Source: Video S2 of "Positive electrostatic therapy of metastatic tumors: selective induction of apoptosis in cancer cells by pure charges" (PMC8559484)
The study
The authors place an insulated metal patch carrying positive electrostatic charge (PEC) from a high-voltage generator next to cultured human breast cell lines, and on tumours in mice, and test how cells respond.

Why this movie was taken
It belongs to the 3D culture part. Hanging-drop spheroids (about 100-150 µm when collected) are embedded in collagen I gel and followed by time-lapse. The label gives the cell line as MCF-7, a hormone-receptor-positive breast cancer line. Two panels: a) control, left; b) PEC exposure, right (16 nC, 1 kV in the text). The images look like transmitted light with no fluorescent marker; background colour differs between panels. The text says exposure began 12 h after implantation; an on-screen label, 'PEC Exposure has been started', appears under panel b. The paper scores spheroid area, sprouts and detached cells. No clock or scale bar is visible in the frames supplied; the frame interval is not stated. The late frame supplied is a near-black fade.

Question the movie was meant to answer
How do the outline, sprouts and surrounding cells of an MCF-7 spheroid change over time, with and without PEC?

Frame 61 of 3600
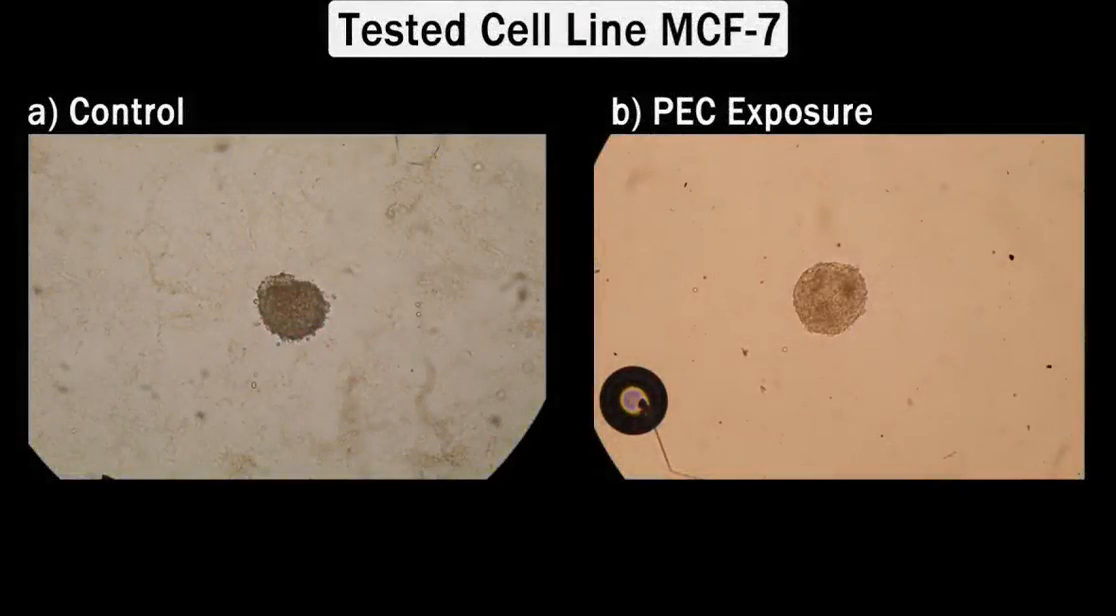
Each MCF-7 spheroid is a ball of luminal-type breast cancer cells held together mainly by E-cadherin junctions, which couple neighbouring actin cortices and, in other work, give these aggregates a tissue-like surface tension that rounds them up. Collagen I surrounds each ball. Rim cells can grip its fibres through integrins and pull, so the outline depends on cohesion and division within the spheroid against traction and migration into the gel. MCF-7 cells are not static: elsewhere they move into fibrous matrix mostly as connected groups that keep E-cadherin (PMC6875428), so some cohesive spreading is the likely default. The experiment asks whether a nearby positive charge shifts that balance toward sprouting, shedding or shrinkage; how charge would reach the cells is not something this movie can show.

Both spheroids are still cohesive, have no clear sprouts and are about equally wide, and the exposure label has not appeared, so this is probably the baseline. They are not matched in texture, though. The control is denser to transmitted light, with a knobbly rim where rounded cells sit loosely attached, perhaps incompletely compacted or dying, and a few isolated round cells already lie in the gel below it. Later single cells there need not have been shed. The spheroid assigned to PEC is rounder, smoother-edged and more translucent, perhaps thinner or less packed. Each spheroid is therefore best compared with its own start.

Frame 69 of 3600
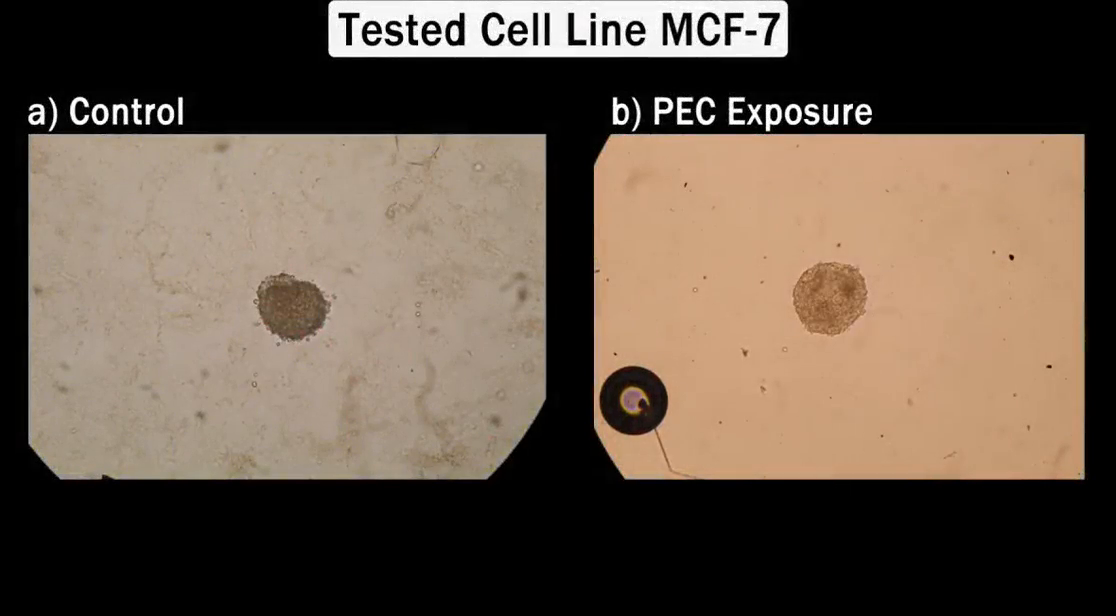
Both spheroids hold their shape over this short interval, so cohesion within each ball and its anchorage in the collagen are staying in balance. The spheroid assigned to PEC keeps the same round outline and the same denser patches inside. No rim cell extends a sprout or leaves for the gel, and the exposure label is still absent, so this remains probable baseline behaviour.

The control also keeps its size and density. The rounded cells on its rim look slightly rearranged, which could reflect blebbing or loosely held cells shifting, but the difference is too small to call shedding or compaction.

This stillness does not mean the cells are inactive. Junction turnover and cortical tension can continue without moving the outline, and division or invasion in other 3D cultures usually takes hours to alter it. With the frame interval unknown, the movie cannot yet give a rate for either spheroid.

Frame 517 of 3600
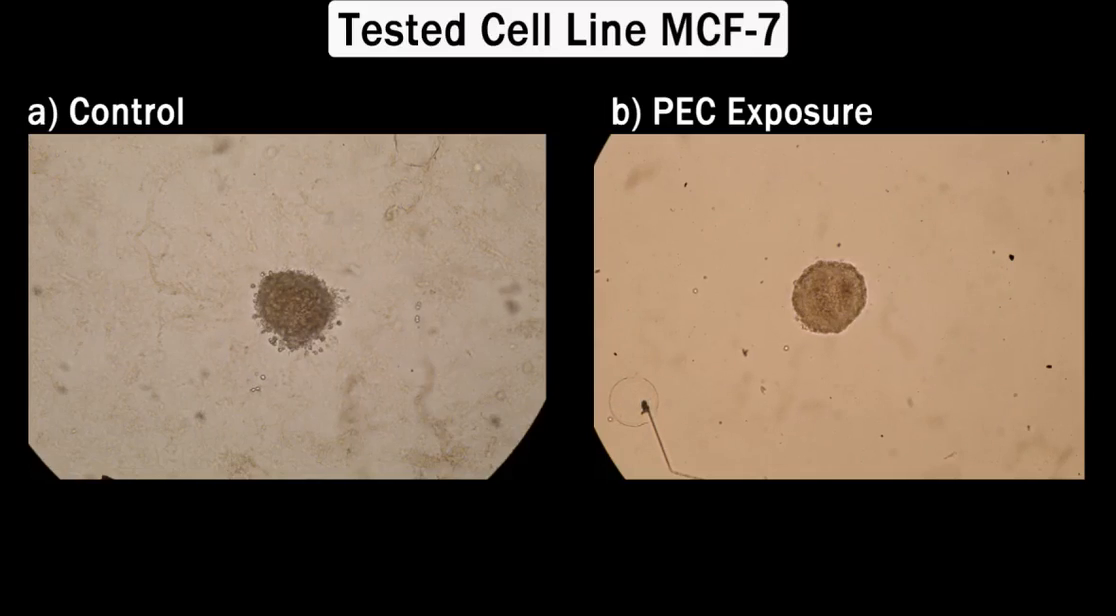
The control spheroid is loosening at its surface while its core stays cohesive. Its lopsided body rounds out and widens by roughly 15 per cent, and over the second half of the interval rounded cells gather in an uneven fringe, some apparently separated from the mass. These cells have probably weakened their E-cadherin contacts while gripping collagen, or are dying and being extruded. Their round shapes and the lack of multicellular strands argue against organised sprouting, but cannot separate rounded migration from shedding.

Division is visible in this gel. Below the control, an adjoining pair of isolated cells moves apart early on, and one of the two later elongates, pinches and becomes a doublet. Cells outside the spheroid are therefore alive, cycling and able to multiply without being shed, and division may also add to the spheroid's widening.

The spheroid assigned to PEC keeps its diameter and closed outline. Its centre becomes darker relative to the surrounding gel and its edge crisper, which could mean tighter packing, added cells or a slight change of focus.

The exposure label is still absent, so the two spheroids have apparently diverged before treatment. Starting condition or local gel probably explains this, and a later difference cannot automatically be credited to charge.

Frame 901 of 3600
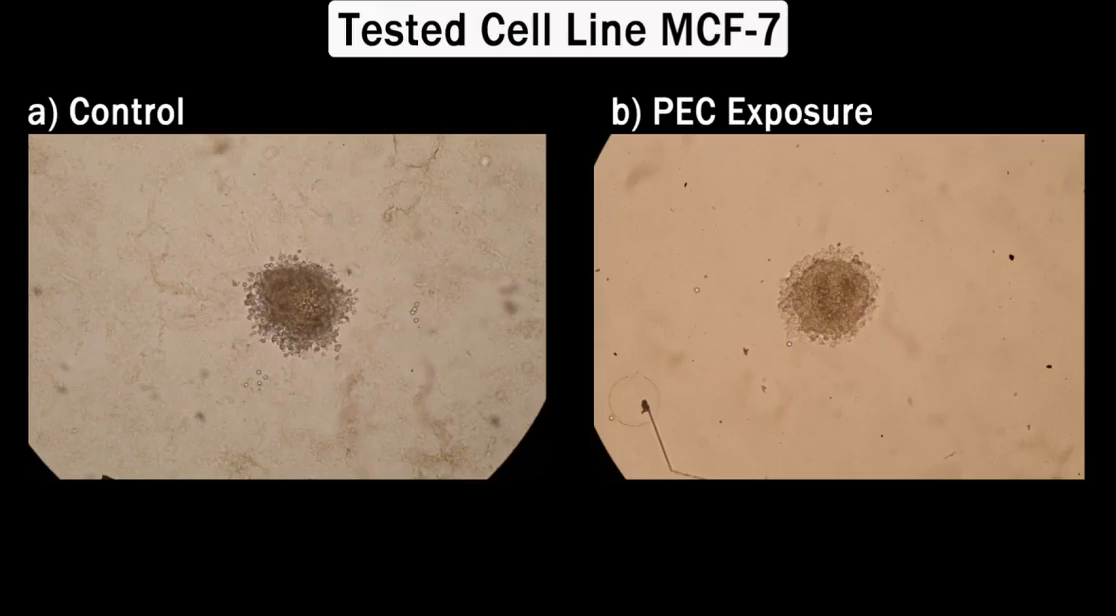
The spheroid assigned to PEC now loosens at its surface much as the control did earlier. It first widens slightly with a closed edge. A few rounded cells then appear along one side, and by the end a translucent fringe of individual cells surrounds almost the whole denser core, making the mass about a third wider. Rim cells are probably loosening their E-cadherin contacts and gaining hold on the collagen, while the centre stays at least as dark as before and so is not visibly emptying.

The control keeps expanding more steadily, and its fringe thickens all round while the core stays dense. Both fringes are made of separate rounded cells, not strands, so this still looks like loosening of the rim without organised sprouting. In the gel below the control, the second isolated cell also divides, soon after the first, leaving a group of four. Division is thus an observed source of new cells here and probably helps widen both spheroids.

The exposure label remains absent, so this dispersal is apparently baseline behaviour, and by its end the two masses are nearly the same width. The earlier divergence now looks more like a difference in timing.

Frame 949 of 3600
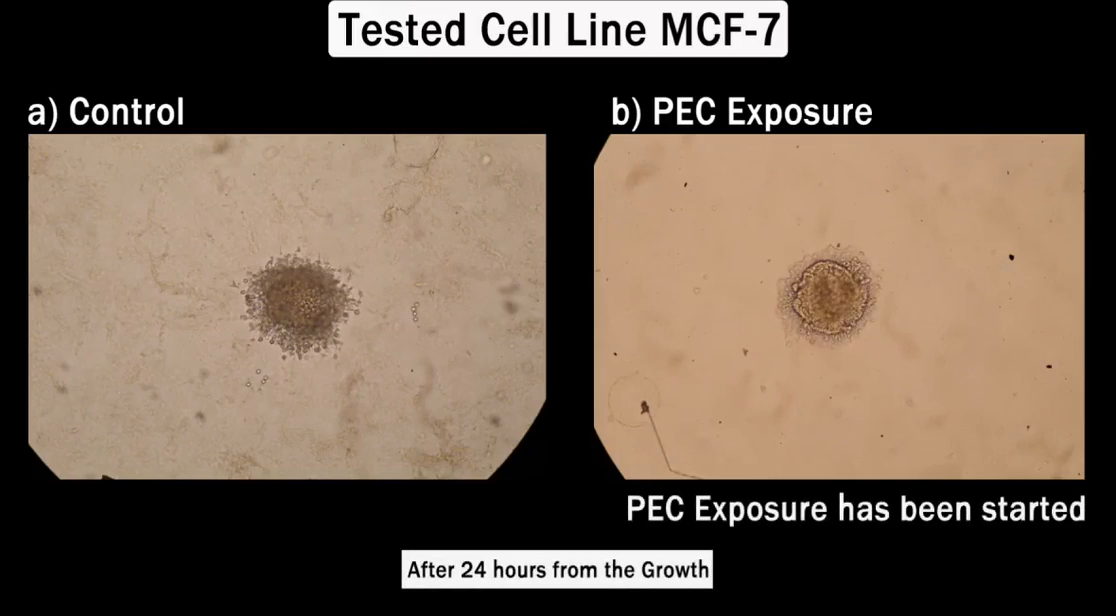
The spheroid entering PEC exposure has not clearly responded yet. Its dense core suddenly appears sharply bounded inside a fainter collar of cells, but the change comes in one step and then holds. Specks and fibres in the surrounding gel also fade or blur at that moment, so a focus shift, probably when the charge was set up, explains most of it. The collar still reaches about as far as before, which argues against rim cells being pulled back in. Contraction of cortical actomyosin could sharpen a core, but would probably be more gradual.

The new view does suggest the spheroid's organisation: a thick, cohesive centre surrounded by thinner, looser cells. The control keeps its dense core and rounded fringe, with only slight rim rearrangement.

The exposure label now confirms that the earlier loosening was baseline. It appears with a 24-hour growth label, whereas the text gives 12 hours after implantation; the two may count from different starts. This refocused view is the safer reference for later changes.

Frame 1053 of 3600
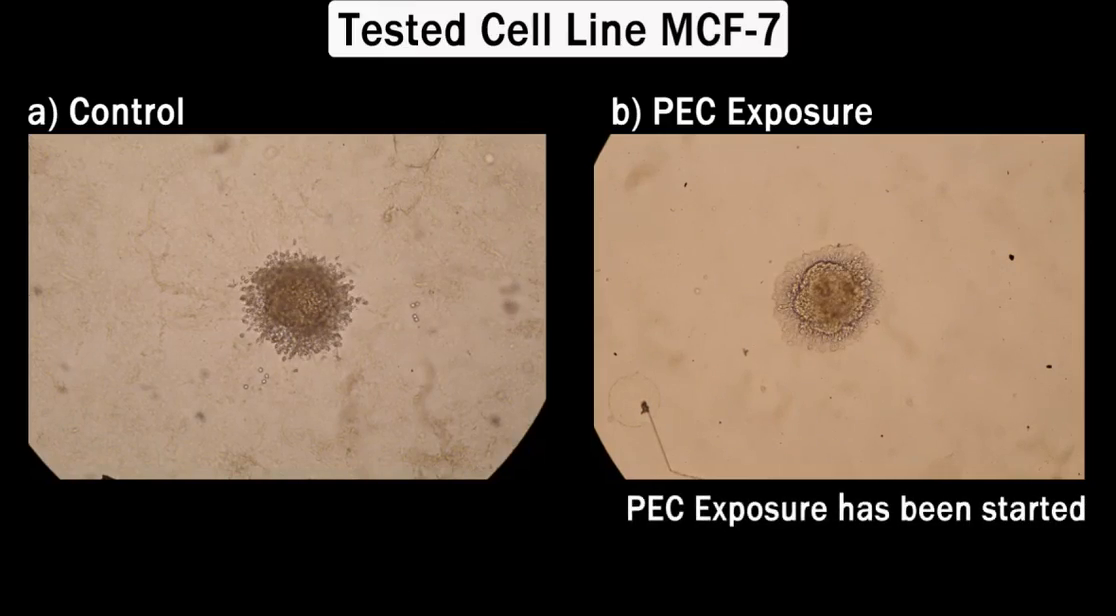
The exposed spheroid is still spreading at its rim, so early charge exposure has not visibly stopped the outward movement that began beforehand. Its collar widens slightly and gradually, and the faint halo becomes a more continuous band of pale, closely packed cells with a scalloped edge. Those cells probably keep some E-cadherin contacts while gripping the collagen, flattening outward as a thin skirt from the thick core. That looks more collective than the individual-cell fringe I described earlier, although the changed focus helps reveal it. Division could contribute, but no individual division can be followed here.

The control spreads a little too, but its rim remains a ragged collection of separate cells, some now extending outward in short radial projections. These could be early sprouts or loosely attached cells pulling on the matrix; neither forms a long strand. The dense core persists in both spheroids. Continued widening also argues against the sharp core seen at exposure onset being a lasting whole-spheroid contraction.

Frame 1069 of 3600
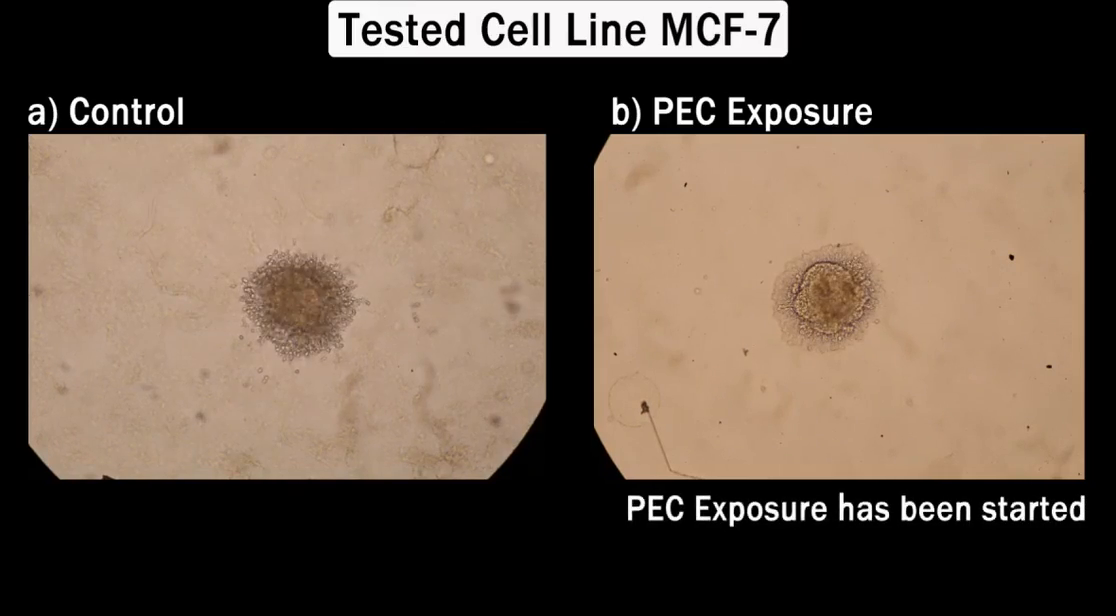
Neither spheroid clearly changes its spread over this short interval. The control's fringe turns from dark, pointed pieces into crisp, bright-centred round cells, but it does so in one step, together with a blurring of the core and a change in the gel fibres, so a focus shift explains it. The new plane shows a rim of many rounded cells, packed around the core but individually distinct, as expected if E-cadherin contacts there are weak or partial. The short radial projections I described earlier are therefore better read as loosely attached round cells than as early sprouts. The few isolated cells nearby also fade with focus, so their number cannot measure shedding.

The exposed spheroid is unaffected by that step. It keeps its pale, scalloped collar at about the same reach and the same sharp core boundary, so its rim cells probably hold both their grip on the gel and their contacts with neighbours. No charge-specific response is evident yet.

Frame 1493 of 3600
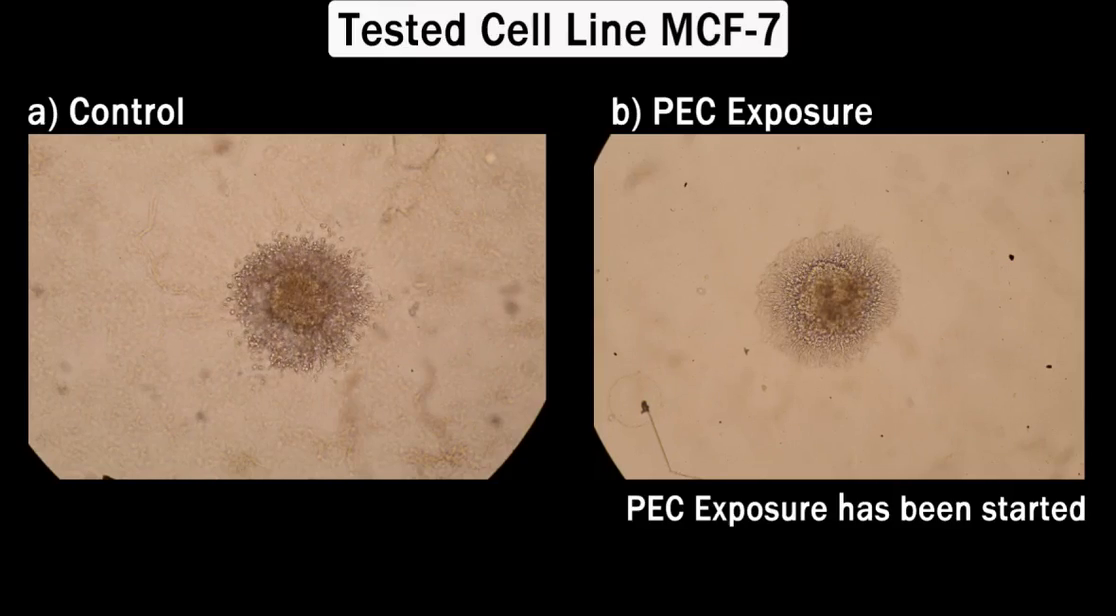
Both spheroids are growing outward around centres that persist, so charge exposure has not visibly halted dispersal. In the control the band of rounded cells broadens and the whole mass becomes roughly a quarter wider. Its dark body is gradually set off as a narrower core, but that core barely lightens and is still nearly as wide as the original ball. A few separate cells appear just beyond its rim, probably having lost their last E-cadherin contacts, but no multicellular strand forms. The spreading lower rim also comes close to the isolated cells that divided in the gel earlier.

The exposed spheroid widens by about a third. Its heavy core boundary breaks up and bright-centred cells fill the zone around it, while the outer collar becomes a broad, faint skirt. Its centre grows slightly darker, not paler. Rim cells pulling on collagen, with division supplying new cells, would explain both outgrowths.

A centre that keeps its darkness argues against spreading simply by draining cells from the middle, although inner cells could be replaced as they move out. The two masses end almost equally wide, so the exposed spheroid's greater gain looks more like a catch-up than an effect of charge.

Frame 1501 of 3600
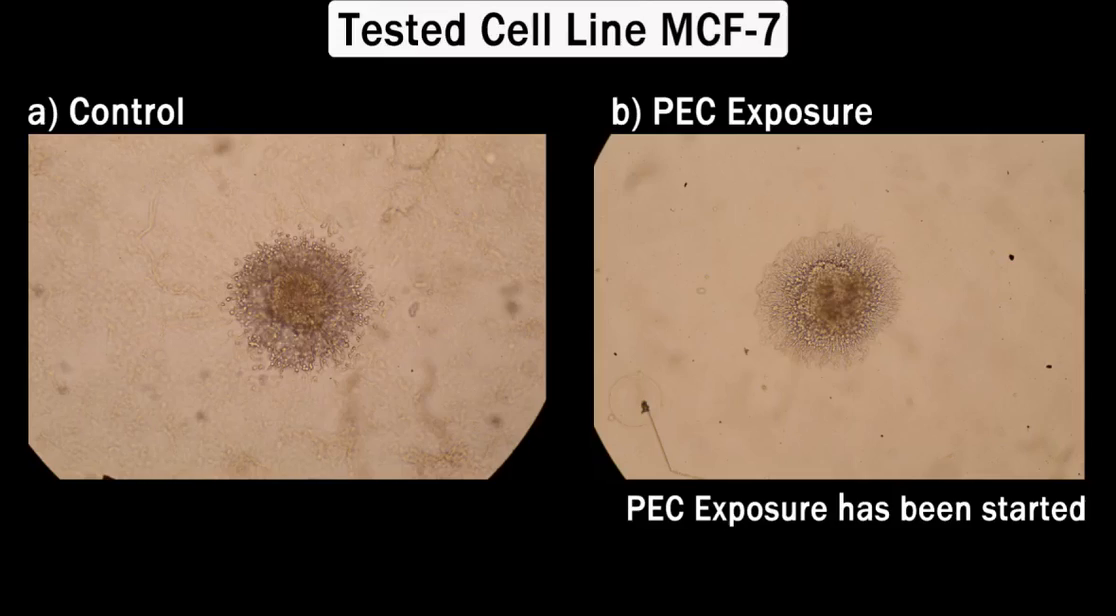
Neither spheroid measurably changes its spread over this short interval. The control's rim becomes easier to read, but its crispness rises in one step without any change in reach and then falls back, as it does at regular intervals through this compressed movie, so it does not report a loss of adhesion.

The sharper rim shows many rounded cells with gaps between them, which supports weak or partial E-cadherin contact at the edge while the dense core stays together. A small group just beyond the rim now looks fanned out, and a few cells elsewhere on the edge seem elongated along the radius. Some cells may therefore be polarising and pulling on collagen, so my reading of the edge as only loosely attached round cells was probably too simple. They still form no long multicellular strand.

The exposed spheroid keeps its patchy core, granular middle zone and faint, smoother skirt, giving no sign of a charge-specific response here.

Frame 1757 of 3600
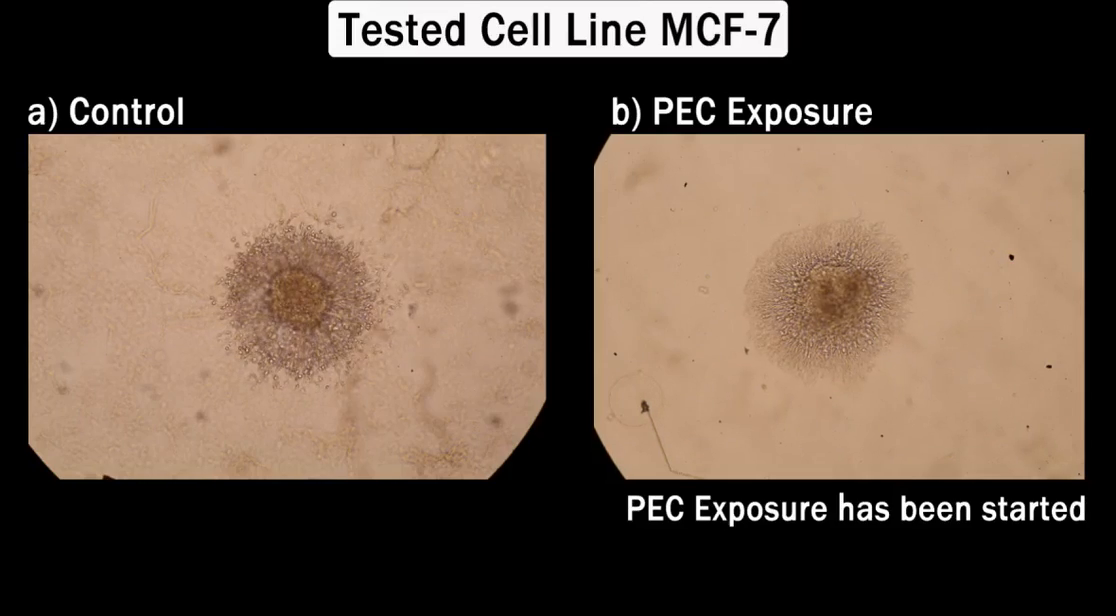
Both spheroids keep spreading into the collagen at a similar pace, each widening gradually by roughly 15 per cent, and they end almost equally wide. About 23 hours of charge exposure, if playback is even, has therefore neither visibly restrained nor hastened outward movement. In the control, the band of rounded cells broadens on all sides, and more single cells sit just beyond its edge. They have probably slipped their last E-cadherin contacts while pulling on the matrix, although the isolated cells that divided in the gel are also being reached by the rim. No long multicellular strand forms.

The control's core keeps its size and darkness. It gradually becomes rounder and sharply bounded, with fine radial streaks in the cells around it. A cohesive or less motile remnant, perhaps nutrient-starved, may stay behind as looser cells move out and divide.

The exposed spheroid's skirt also becomes radially grained, suggesting cells aligned along outward traction, but its edge stays more continuous and sheds few distinct cells. The control already had isolated cells in its gel and a looser rim before exposure, so that contrast cannot be credited to charge.

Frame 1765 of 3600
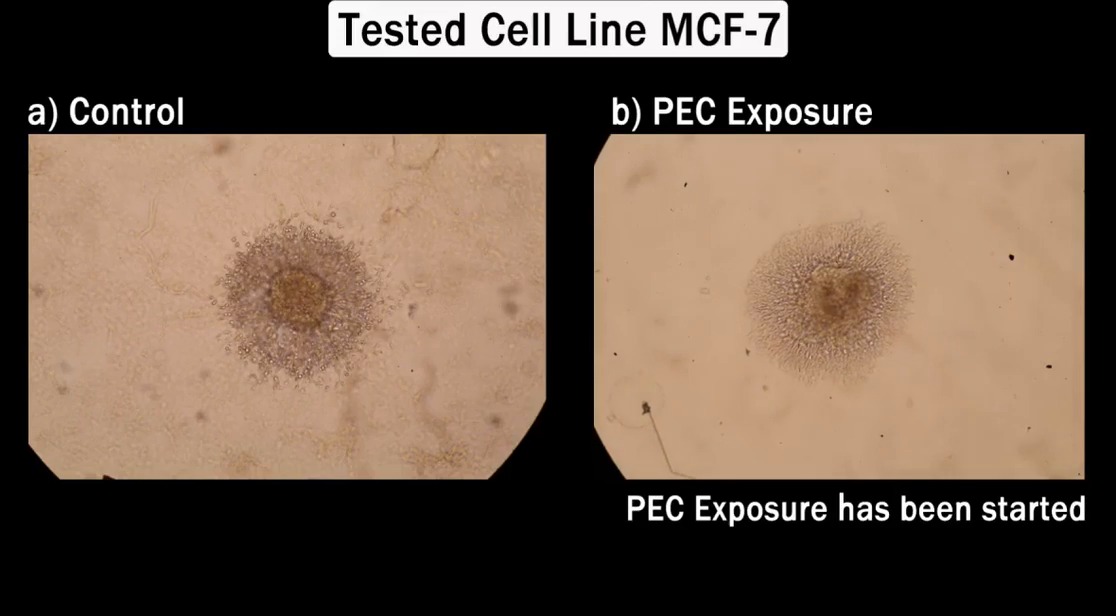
Neither spheroid visibly spreads or retracts over this short interval, so there is no new response to charge. The exposed spheroid does show its organisation better: its pale skirt resolves into fine radial rows of narrow, closely packed cells reaching almost to the edge, while the core and overall reach stay the same. The change is abrupt and a ring around a speck in the gel vanishes with it, so a focus shift explains it better than sudden polarisation.

The clearer rows strengthen the idea that skirt cells are aligned along the direction of spread, probably by integrin-based pulling on collagen while E-cadherin contacts keep neighbours together. Crowding from cells pushed outward could align them too. The edge is finely toothed, especially on the upper right, so the smooth continuity I described earlier was partly defocus. No tooth extends as a long strand, and few cells stand clearly apart.

The control keeps its compact core and fringe of rounded cells.

